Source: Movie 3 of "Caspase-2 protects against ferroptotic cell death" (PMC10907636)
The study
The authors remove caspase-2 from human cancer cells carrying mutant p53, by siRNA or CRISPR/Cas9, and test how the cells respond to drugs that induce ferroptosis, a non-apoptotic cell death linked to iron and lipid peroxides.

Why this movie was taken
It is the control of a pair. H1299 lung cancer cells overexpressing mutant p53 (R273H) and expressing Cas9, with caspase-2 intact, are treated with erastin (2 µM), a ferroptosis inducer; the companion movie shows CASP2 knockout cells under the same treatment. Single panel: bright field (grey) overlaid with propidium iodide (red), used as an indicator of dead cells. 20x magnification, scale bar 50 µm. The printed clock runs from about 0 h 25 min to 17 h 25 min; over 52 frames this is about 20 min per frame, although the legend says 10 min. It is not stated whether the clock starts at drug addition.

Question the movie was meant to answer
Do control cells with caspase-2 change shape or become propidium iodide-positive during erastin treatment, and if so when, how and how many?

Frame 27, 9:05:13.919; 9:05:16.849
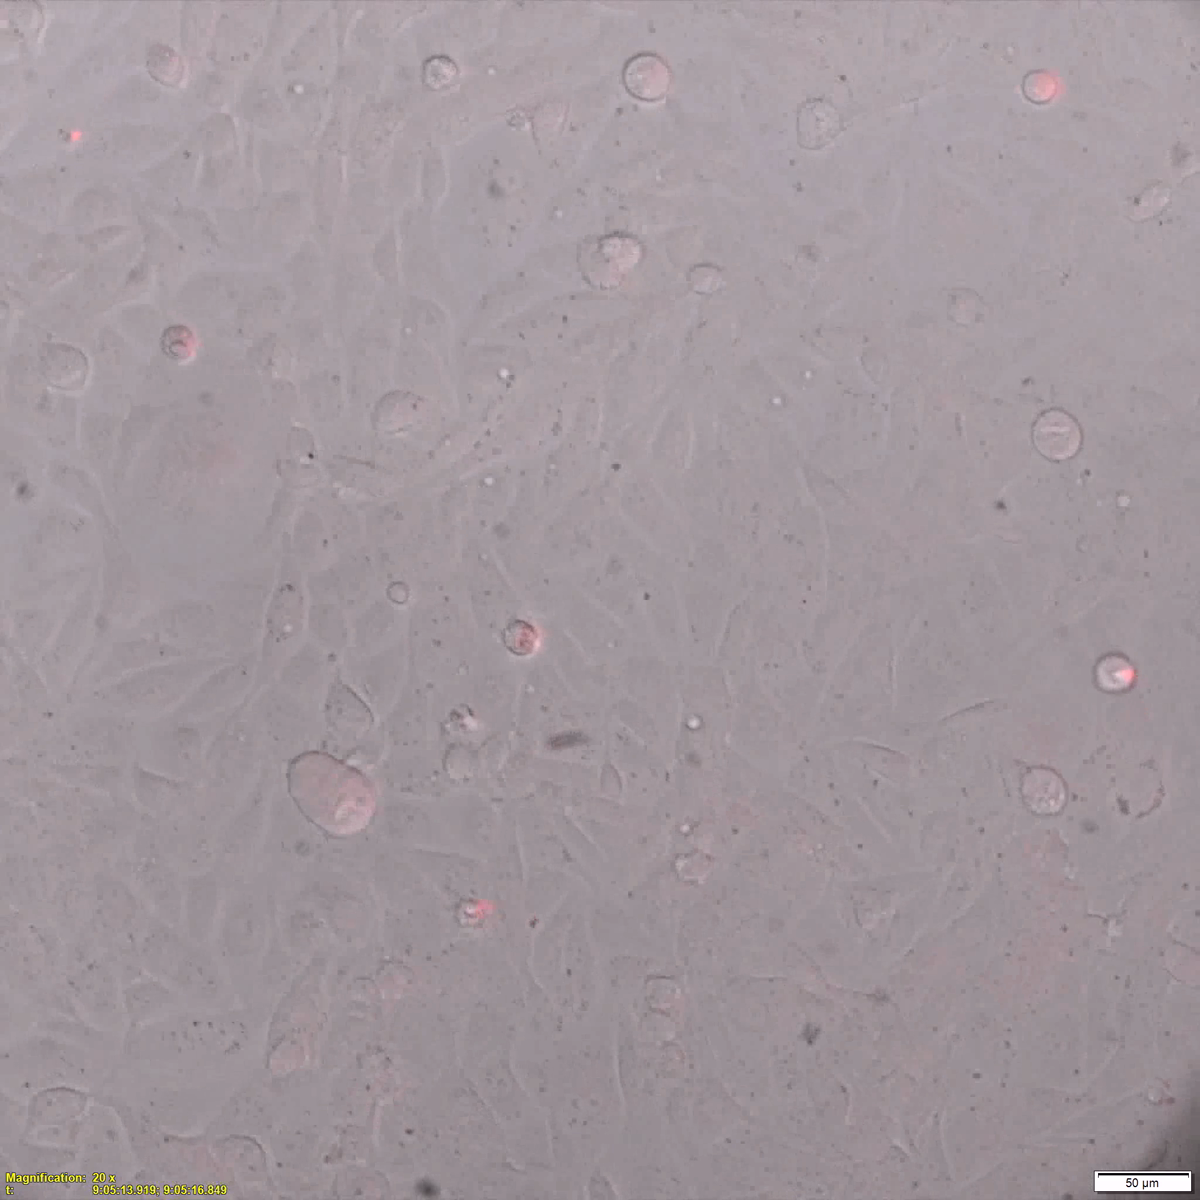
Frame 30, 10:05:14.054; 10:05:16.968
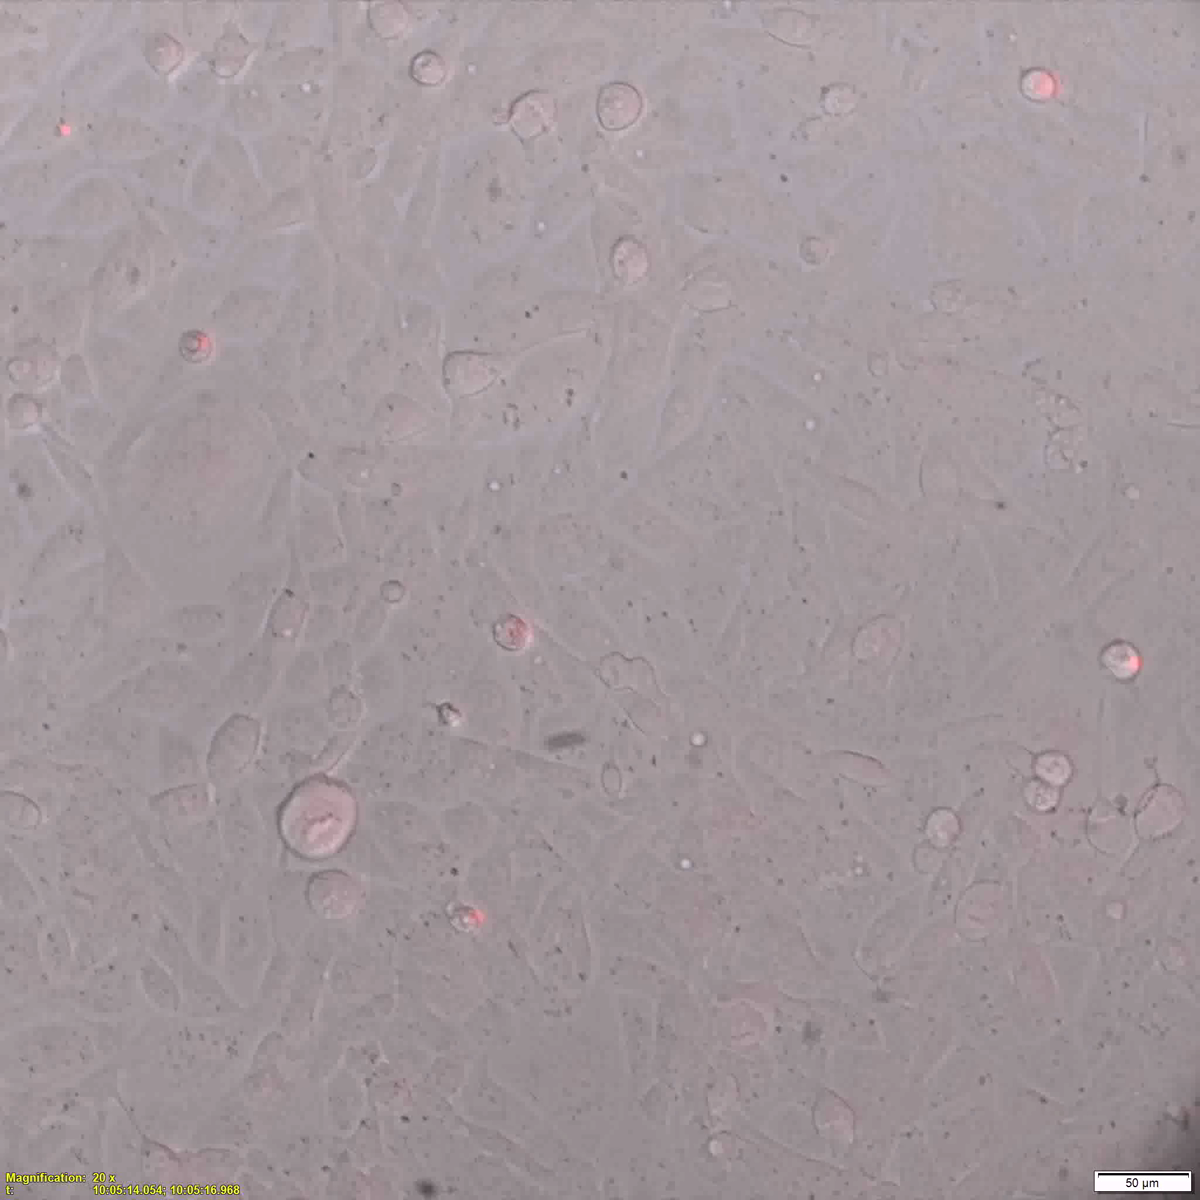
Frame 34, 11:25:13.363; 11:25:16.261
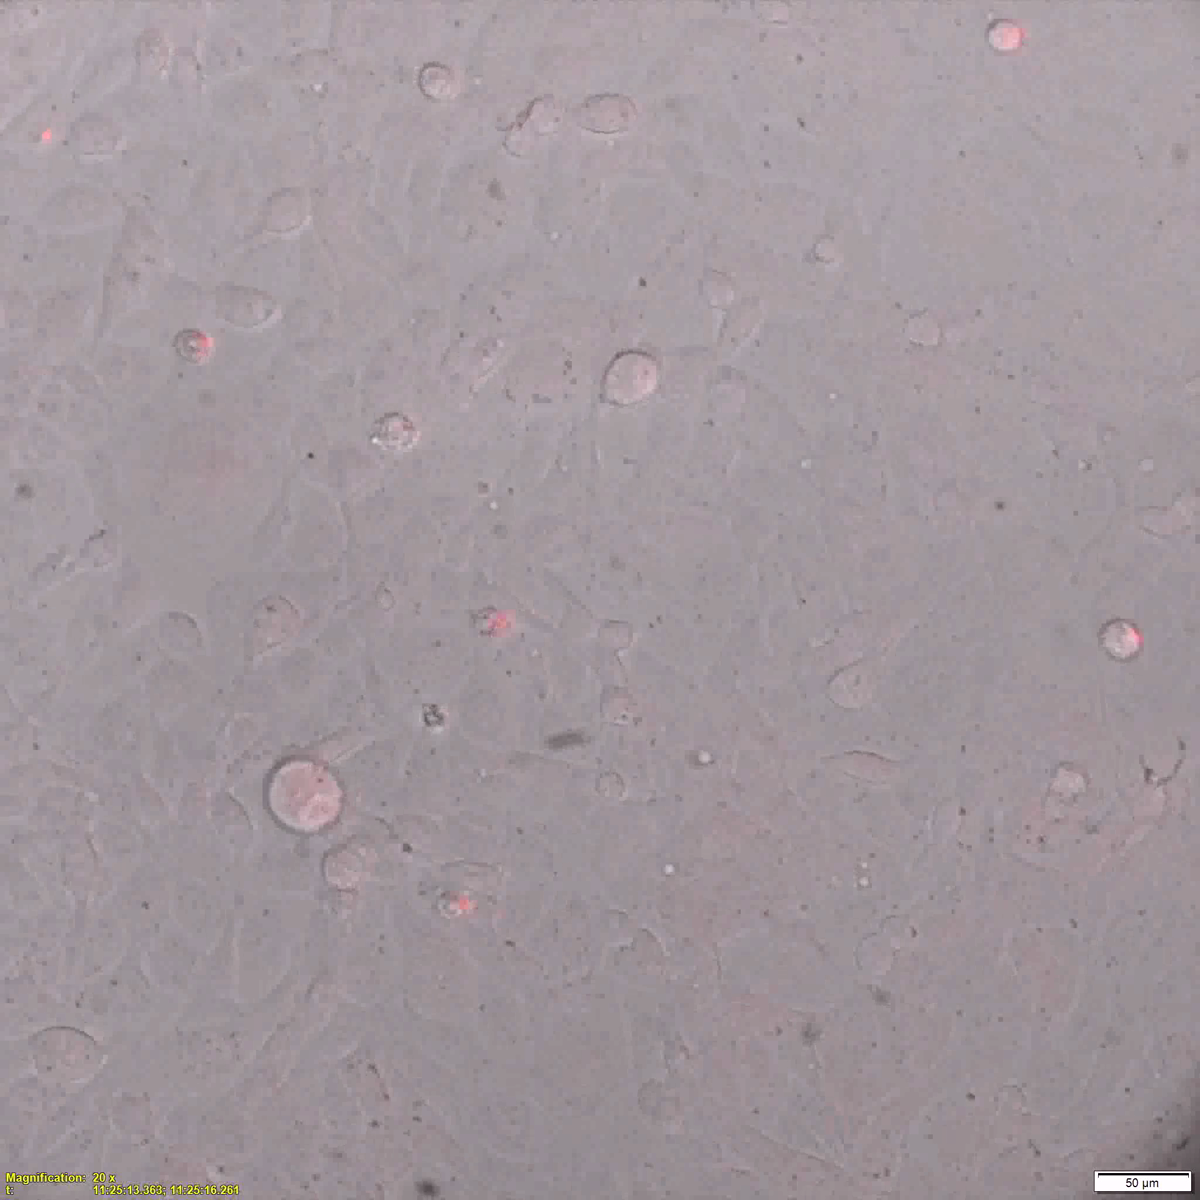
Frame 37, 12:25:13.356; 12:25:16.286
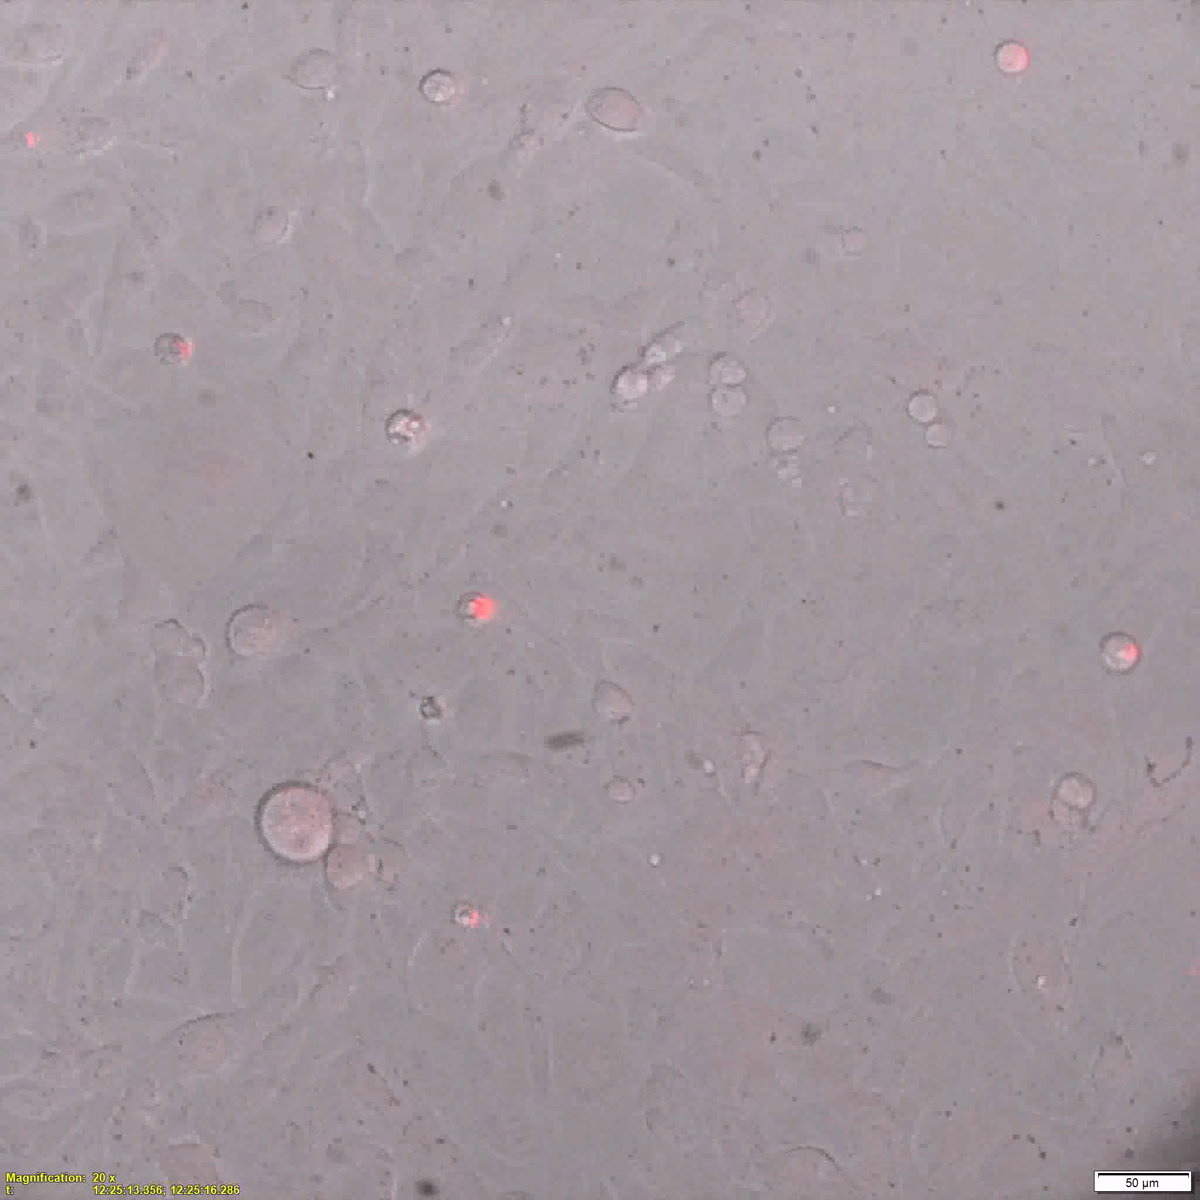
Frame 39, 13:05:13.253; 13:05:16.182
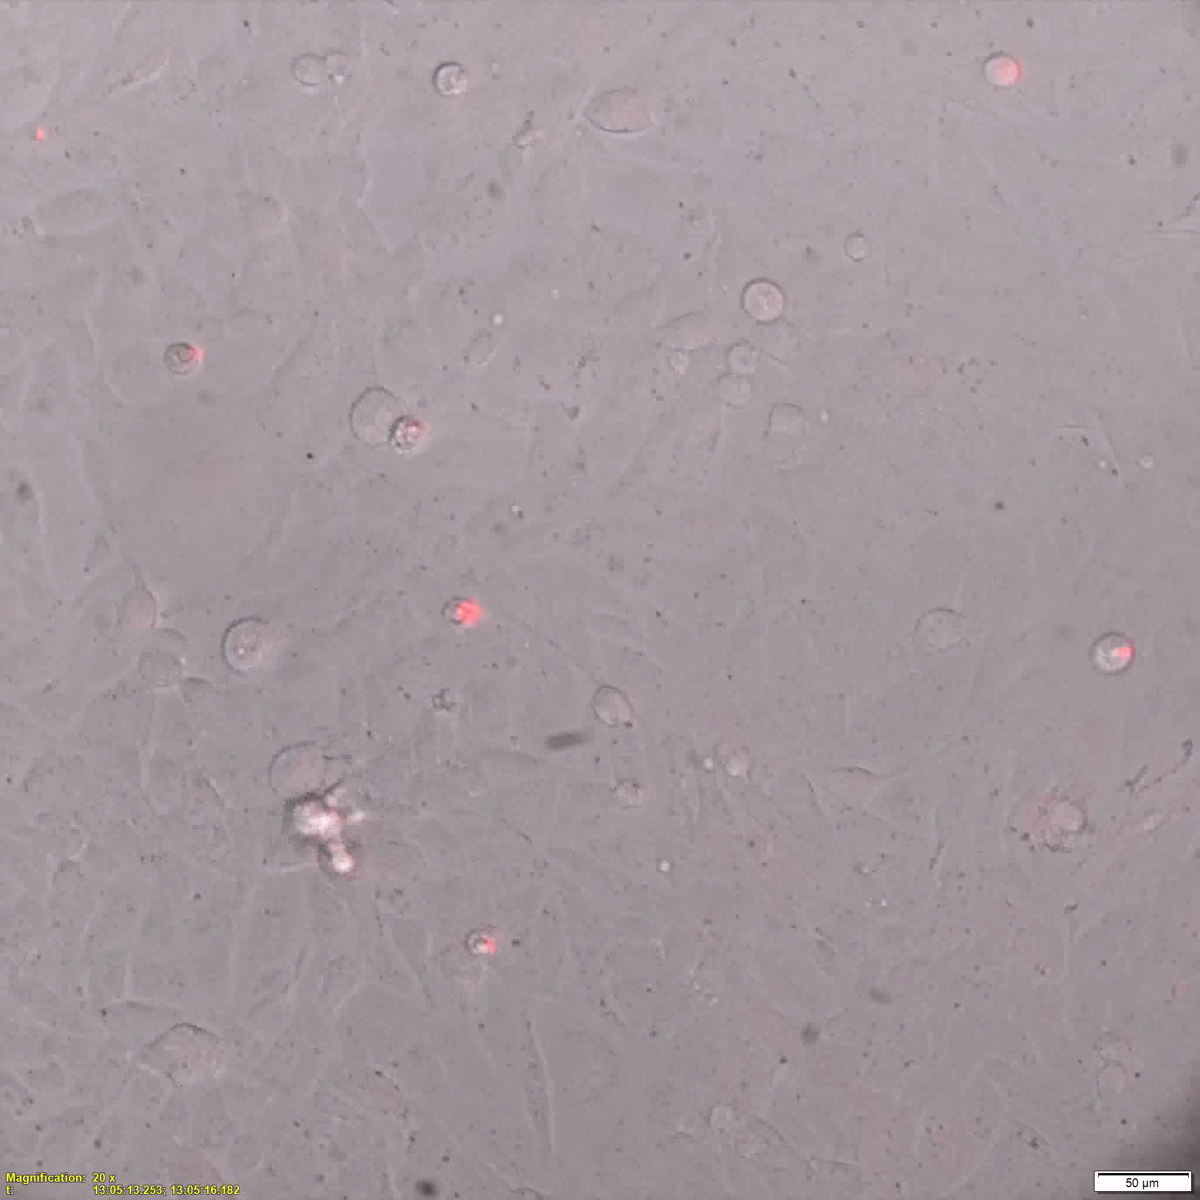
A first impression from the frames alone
Giant cell survives a long mitosis and violent lobing, but ends as a much smaller sphere beside a spread sheet with a tinted disc. Seen: the flat giant retracts from about 7:45, is a sphere about 40 µm across with an internal band by 10:05, breaks into bright lobes at 12:45 and is a compact ball about 30 µm across by 14:05. It becomes angular by the end without clear propidium iodide. For spheres, going from 40 to 30 µm removes more than half the volume. A small side body lies against it at 13:45, and in frames 49-50 a faintly tinted patch, possibly a nucleus, lies just above it in a thin spread area. Inference: very unequal cytokinesis may have left one well-spread daughter and one round daughter that re-attached hours later, rather than mitotic slippage of the whole cell. If so, a giant cancer cell exposed to erastin passed through catastrophic-looking blebbing and left living progeny. A neighbour sliding in, or volume shed as blebs or lost as water, could look the same.

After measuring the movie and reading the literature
Giant cancer cell likely divides unequally, stays dye-free
One giant lung cancer cell under erastin rounds up for about three hours, breaks into violent lobes and becomes a much smaller dye-free ball beside a new flat patch that is probably, but not certainly, its sister.

The deciding tests, DNA and membrane labels, fast frames and an untreated control, are absent, so lineage and cause stay unproven. What follows concerns one focal cell.

The first reader's observation holds. A very flat giant with a faintly tinted nucleus is in the lower left from the start. It retracts at about 7:45, is a sphere of 34-37 µm for some three hours and shows an internal band typical of a mitotic plate. At 12:45 it breaks into bright lobes, and by 14:05 a ball of about 25 µm remains, later 26-28 µm. Taken as spheres, half to two thirds of the volume has left the ball. The ball peaks at 13-29 units of tint, against objects averaging 45-80 for dead cells, and is angular but not spread at the end.

Where the flat patch beside it came from is less certain than I first judged. A hand-placed disc was blank before cleavage and tinted after. A fixed, drift-corrected disc shows that the sphere had covered the site earlier, leaving only frames 36-37 as a clean blank, followed by 5.0-6.7 from frame 39. The timing still fits a daughter, and a tinted bridge joins patch and mass in frame 38. But a strip touching the sphere before cleavage loses its tint, 4.7 to 0.0, as the patch gains it. Either a neighbour moved across, or a daughter took over the giant's own retained tail. I put unequal, probably multipolar, division at 60% and a neighbour at 28%.

The sheet cannot hold all the missing volume at plausible thickness, and the tint is not conserved, so no mass balance is possible. A small sphere beside the ball is reabsorbed or lost.

The event is not exceptional. Of 4 large round cells followed in this movie, 3 form more than two lobes and 2 partly pull back into one ball; one of these respreads within about two and a half hours. In the knockout movie 1 of 2 followed does something similar before the wave of death. Dye was measured only in the focal cell; the others looked dye-free by eye.

The paper describes neither giant cells nor division in the movies, and Fig. 2c shows only low-power stills. Unequal multi-daughter division with re-fusion and viable progeny is published (also 28, 29). This is a further example of a known kind. Its modest use is a caution: lobing by itself was not followed by visible dye uptake in these 3 cells.

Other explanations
1. The strip cell, or another neighbour, rounds and becomes the sheet: about 28%. FOR: the strip is present in frames 30-37; its tint falls from 4.7 to 0.0 between frames 38 and 40 as the patch 40 px to its left rises; a small cell was dividing just above in frames 27-28. AGAINST: a separate lump is still visible beside the new body in frames 38-39, the new body in frame 39 is about twice as wide as the strip lump, and the ball's lost volume stays unexplained. If the strip is the giant's own retained tail (tint at that attachment in frames 25-29), then a daughter flowed into it and this rival merges with the main reading.
2. Mitotic slippage with volume lost as blebs or water: about 10%. FOR: lobes pull back into one ball by frame 42; chromosome segregation is not visible. AGAINST: it needs a neighbour to explain the new patch.
3. Ferroptotic ballooning or apoptosis: about 2%. AGAINST: no dye uptake, ball still attached and angular at the end, and knockout deaths look different, with mass rounding and bright dye.
4. Image artefact: under 1% (drift).

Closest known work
Nearest, PMC3382600 (opened, passages): bright-field time lapse of tri-, tetra- and penta-daughter divisions with unequal cytoplasm, fusion of daughters and viable progeny. Same: multi-lobed, unequal division with partial re-fusion. Differs: confinement, no ferroptosis drug.
PMC6721694 (opened, passages): heat-stressed polyploid MGC-803 and MCF-7 cells, with slippage, cytokinesis failure, fusion and multipolar division.
PMC9957731 (opened, passages): giant ovarian cancer cells in organoids, asymmetric mitosis and failed cytokinesis, with nuclear labels.
Abstract only: PMC4089188, PMC9101266, PMC13702786.
Left as new: only the setting, one erastin-treated H1299 giant. The searches made found no time lapse of this, which is weak evidence of absence.

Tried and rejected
Chance test for a sustained tint onset: 18 of 112,895 quiet site-frames, but it did not recover the sheet itself, because the sphere overlaps the site earlier. It failed its positive control and is not used.
Hand-placed disc as proof of eight blank frames: narrowed to two after the fixed-disc test.
Mass balance from tint: rejected, the signal drifts with brightness and focus.
Volume balance from sheet area: edge vague, height unknown.
Automatic sphere detection: finds both main-movie giants and one hit in Movie 4, checked by eye; not run on Movies 1 and 2.
Bottom cell of frames 44-52 as a matching unequal division: its spread piece lay beside it before division, so it is not counted. It also shows that such a strip beside a mitotic cell is easily mistaken for a daughter.

